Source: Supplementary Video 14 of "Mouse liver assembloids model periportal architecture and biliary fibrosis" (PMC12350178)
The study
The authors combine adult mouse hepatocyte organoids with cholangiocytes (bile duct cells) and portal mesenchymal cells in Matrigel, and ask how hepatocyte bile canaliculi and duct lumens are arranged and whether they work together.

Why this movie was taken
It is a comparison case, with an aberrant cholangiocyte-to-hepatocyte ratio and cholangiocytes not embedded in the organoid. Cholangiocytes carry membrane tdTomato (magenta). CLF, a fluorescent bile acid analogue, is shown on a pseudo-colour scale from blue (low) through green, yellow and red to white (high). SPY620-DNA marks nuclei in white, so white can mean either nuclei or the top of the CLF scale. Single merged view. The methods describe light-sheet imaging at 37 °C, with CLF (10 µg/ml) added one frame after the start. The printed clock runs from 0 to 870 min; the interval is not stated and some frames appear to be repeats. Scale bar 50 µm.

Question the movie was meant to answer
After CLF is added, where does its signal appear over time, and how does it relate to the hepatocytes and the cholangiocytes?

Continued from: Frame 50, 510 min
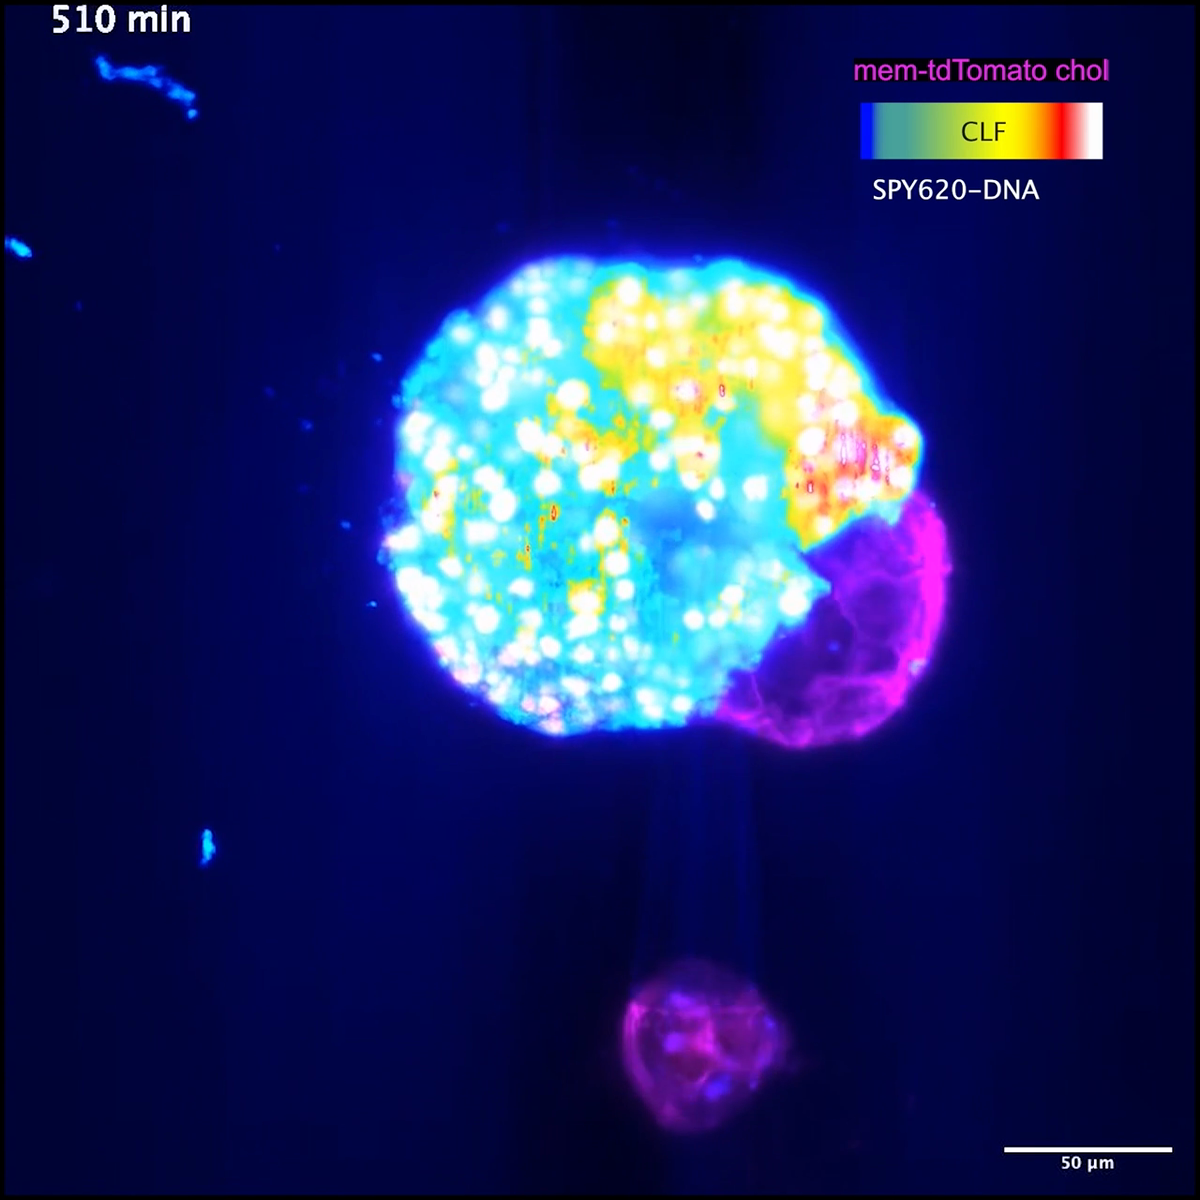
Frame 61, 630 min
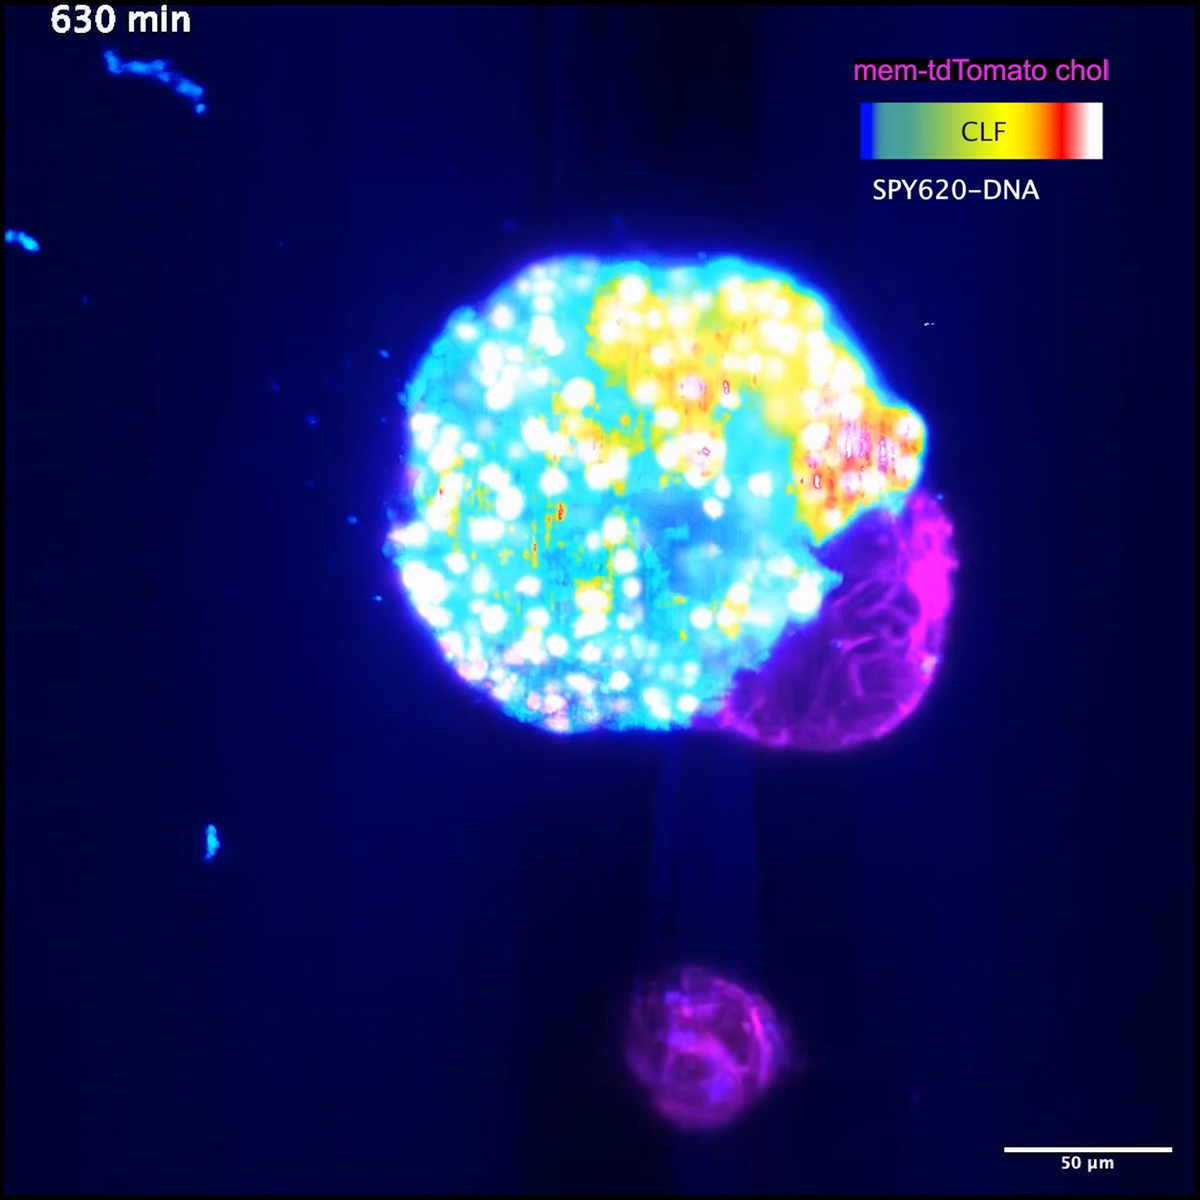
Cholangiocytes keep remodelling while the hepatocytes stay at their CLF plateau. In the cap, the broad dark space first has a rounded membrane outline, then by about 555–585 min it narrows to a pocket near the tapered end. By 630 min short, curved tdTomato-rich folds cross most of the interior. My suggestion of an opening lumen now looks weaker: a stable lumen should have kept its boundary, so cells more likely moved across it, though a lumen may have collapsed or left focus. The separate group likewise replaces its partition with several compartments, then curved strands. Its largest CLF patch keeps nearly the same place in the group throughout, so local rearrangement is likelier than rotation of the whole group, unless the patch lies outside the moving cells. Actomyosin contraction probably drives the changes.

Hepatocytes keep their high zone and sharp internal boundary, so retention or balanced uptake and loss persists. The patch near the cap's inner border brightens for a third time by 630 min, at the same site as before. The adjoining cholangiocytes gain no matching CLF, so remodelling has not visibly opened a bile outlet.

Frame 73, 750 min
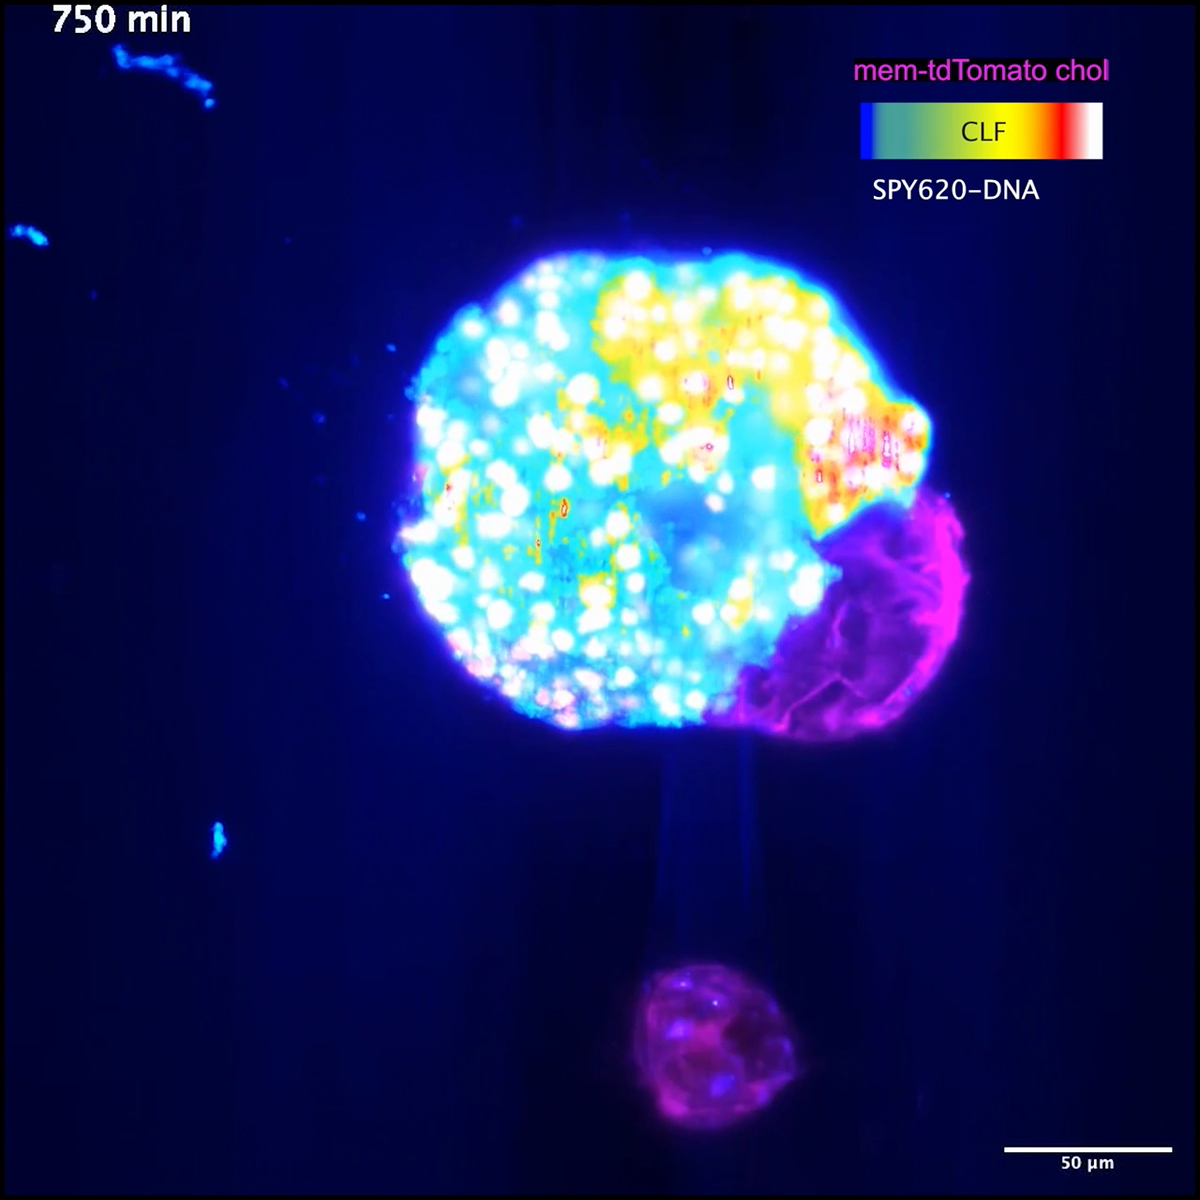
Cholangiocytes are still reorganising their contacts, now without visibly changing CLF handling. In the cap, short folds give way by about 660–675 min to rounded compartments near the tapered end. Thin branching membranes then cross that space by 720–735 min and straighten into an angular line by 750 min. Boundaries this short-lived suggest cells shifting neighbours or moving through the imaged volume, probably by actomyosin contraction, and argue further against a stable lumen. The remaining bright spot on the cap's rim fades by about 705 min. The separate group likewise forms branched partitions, then a central membrane patch beside a darker pocket. Its few low-level CLF patches persist without filling the pocket.

Hepatocytes hold the plateau: the high zone, its sharp edge and the hot lobe barely change, consistent with trapped CLF or balanced uptake and loss. The recurring patch near the cap's inner border peaks by about 690 min, then shrinks, and the cap gains no matching CLF. Most round bright spots across the dimmer hepatocytes are about 7 µm wide and border directly on low-level CLF without passing through the upper scale, as expected for SPY620-DNA in nuclei. The cap shows almost none, so SPY620-DNA probably stains cholangiocytes weakly or is masked there.

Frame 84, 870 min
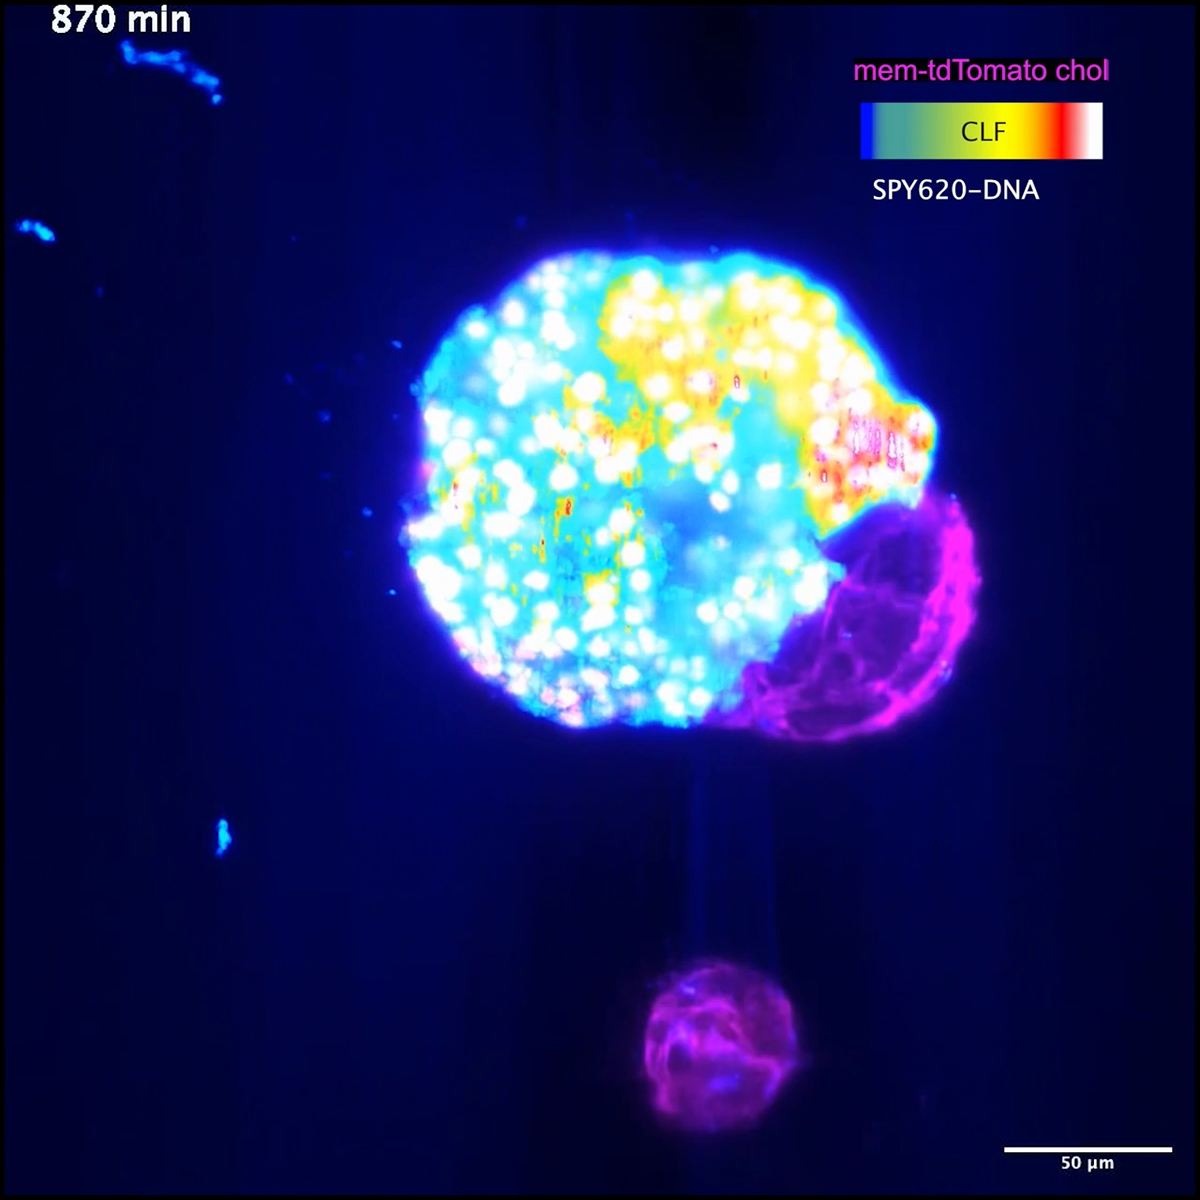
The hepatocytes end the recording still holding their CLF, with no visible route into the cholangiocytes. The high zone, its sharp edge and the hot lobe beside the cap stay near plateau, consistent with balanced uptake and loss or trapping in closed canalicular pockets or vesicles. The recurring patch by the cap's inner border disappears within 15 min, between 750 and 765 min, and does not return. Adjoining cholangiocytes gain no matching signal, so local release, leakage or a focus shift explains it better than ductal drainage.

Cholangiocytes keep rearranging. In the cap, the angular membrane line becomes rounded compartments by 795 min, then straighter strands; by 870 min a pocket outlines the tapered end and the outer wall looks multilayered. The separate group replaces its dark pocket with a transverse partition, then curved strands, and rounds up. Both groups remain motile, but only faint CLF haze and small patches appear in either. Contact with loaded hepatocytes has therefore brought no visible bile transfer in this organoid, although this view cannot exclude transport below detection.

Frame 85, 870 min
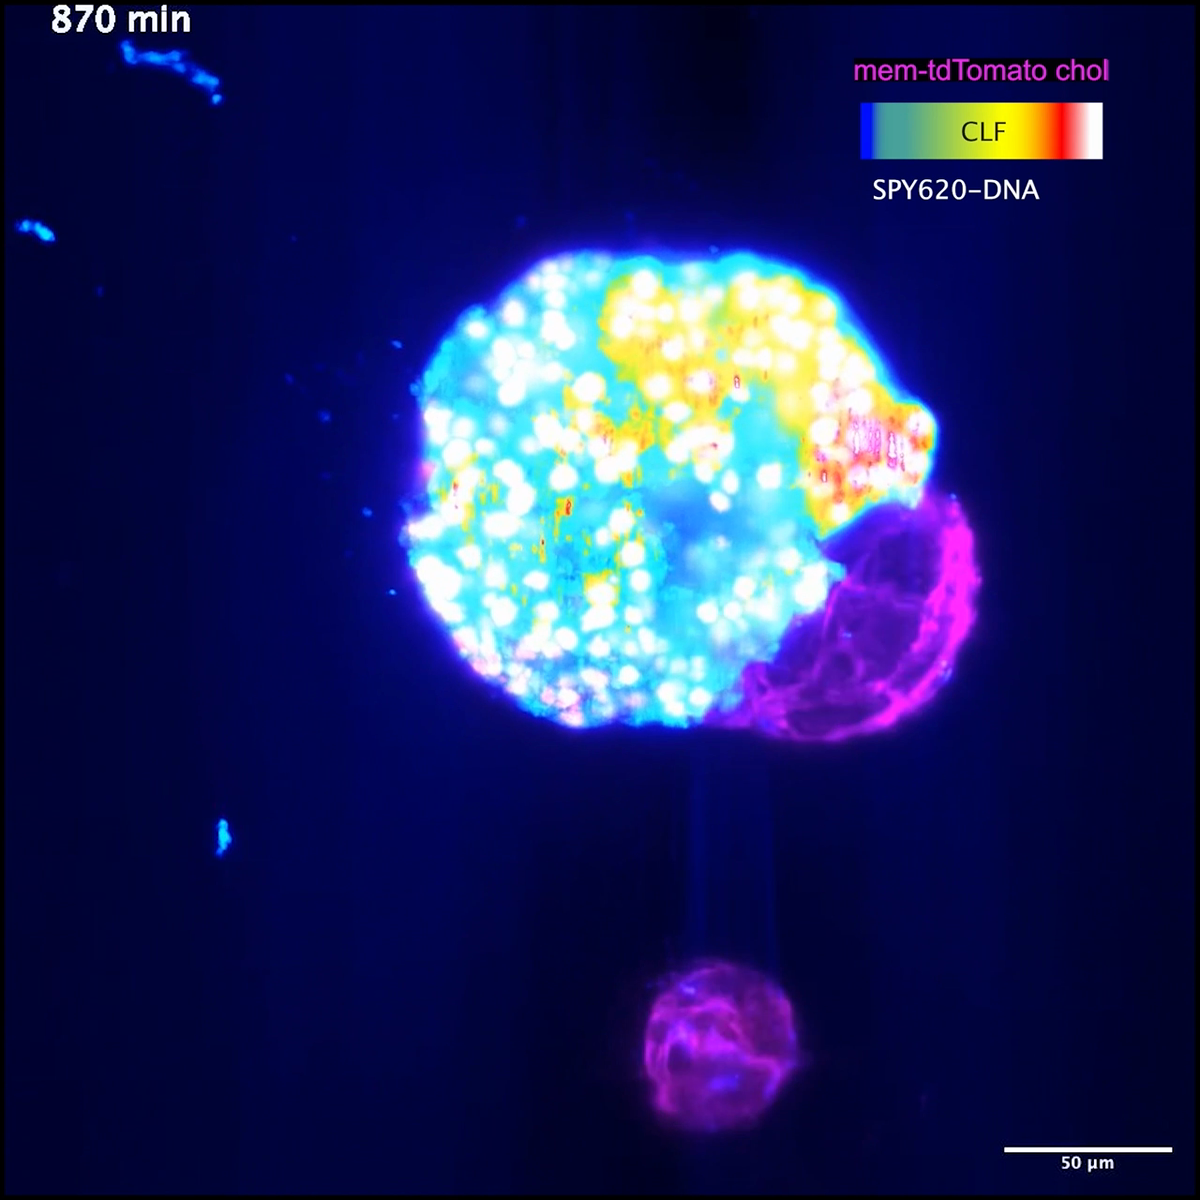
The hepatocytes and cholangiocytes have not visibly changed, because the clock still reads 870 min and every CLF patch, nucleus and tdTomato-marked membrane fold matches the previous frame. This is almost certainly a repeat of the last time point, so it adds no evidence that the plateau persists or that the cholangiocytes have stopped moving.

The end state therefore stands: the hepatocytes hold the CLF, unevenly, while the attached cholangiocyte cap and the separate group carry only faint haze and small patches, with no CLF-filled lumen. This one organoid combines an aberrant cell ratio with cholangiocytes that are not embedded, so it cannot show which of these prevents a connection, and the merged view could miss weak transfer.

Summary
Hepatocytes normally import bile acids, export them into canaliculi sealed between neighbouring cells, and drain them into cholangiocyte-lined ducts. Here the cholangiocytes form a cap on the hepatocyte body plus a separate sphere, and CLF tests whether the relay connects. Hepatocytes loaded diffusely by 15 min and across the organoid by 30 min. Loading then diverged: the lobe touching the cap and the adjoining outer margin led, and bright foci clustered there by 90 min, probably in closed canalicular pockets or vesicles. The high zone spread to about 270 min; some steps, notably at 135, 180 and 270 min, were shared by the medium and are probably partly optical. From about 270 to 870 min hepatocyte CLF stayed near a plateau, apart from a shared dip at 405 min, while the medium and debris faded. That favours retention in the cells, although balanced uptake and loss remains possible. One patch by the cap's inner border rose and fell three times and vanished by 765 min. SPY620-DNA supplied most of the growing round spots over the hepatocytes. Cholangiocytes in both groups kept rearranging their membranes without a stable, CLF-filled lumen. After 270 min the cap's free edge bulged outward by up to about 13 µm and the separate group's outline grew by about a fifth.

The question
The movie answers this partly. CLF appears first and overwhelmingly in the hepatocytes (15–30 min), becomes concentrated and uneven (90–270 min), and stays there to 870 min. The cholangiocyte cap, despite contact with the best-loaded lobe, shows only faint haze and specks, and the separate group a few low-level patches up to about 7 µm wide. The 60, 180, 630 and 870 min frames show this sharp division best. The paper's integrated assembloid (Video 12) looks different: CLF lines thin branching canaliculi, and a tdTomato-marked duct region repeatedly fills and empties. In another hepatocyte–duct culture, CLF entered hepatocytes but not cholangiocytes directly, reached canaliculi by 30 min and biliary tissue by 6 h (PMC8185093). Here the hepatocytes accumulate CLF without visible transfer, and their diffuse filling suggests that canalicular export or organisation may also be poor. The movie does not resolve canaliculi or prove export, cannot exclude weak transfer, and cannot separate the effects of cell ratio, failed embedding or an absent lumen. Bright nuclei also hide peak CLF.

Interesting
1. Hepatocytes kept a sharp boundary between high- and lower-CLF regions from about 45 min to the end. This could reflect domains of different transporter activity, canalicular sealing or maturity. The persistence is clear, the cause uncertain, since depth and illumination contribute. Imaging from opposite sides, then staining for NTCP, OATPs, BSEP and MRP2, with transporter inhibitors, would test it.

2. Cholangiocytes in both groups repeatedly replaced their membrane patterns, attached or not. Two bright spots moved toward each other along the cap's rim, and the separate group's largest CLF patch kept its place, so separate cell movements look likelier than rotation of whole groups. The mechanism, and whether it prevents a stable lumen, is a guess. Sparse labelling with 3D tracking, apical and tight-junction markers, and myosin or ROCK inhibition would help.

3. A cell-sized hepatocyte site by the cap filled around 270, 435–450 and 690 min and faded each time. A canalicular pocket that fills and releases would explain this, but movement through focus could too. Single-channel volumes with a canalicular membrane marker would decide.

4. Cholangiocytes showed almost no nuclear spots, while the hepatocytes showed many. They may exclude or pump out SPY620-DNA, or strong tdTomato and display settings may mask it. Confidence is low to moderate. Separate channels, Hoechst after fixation and an efflux inhibitor would distinguish these.

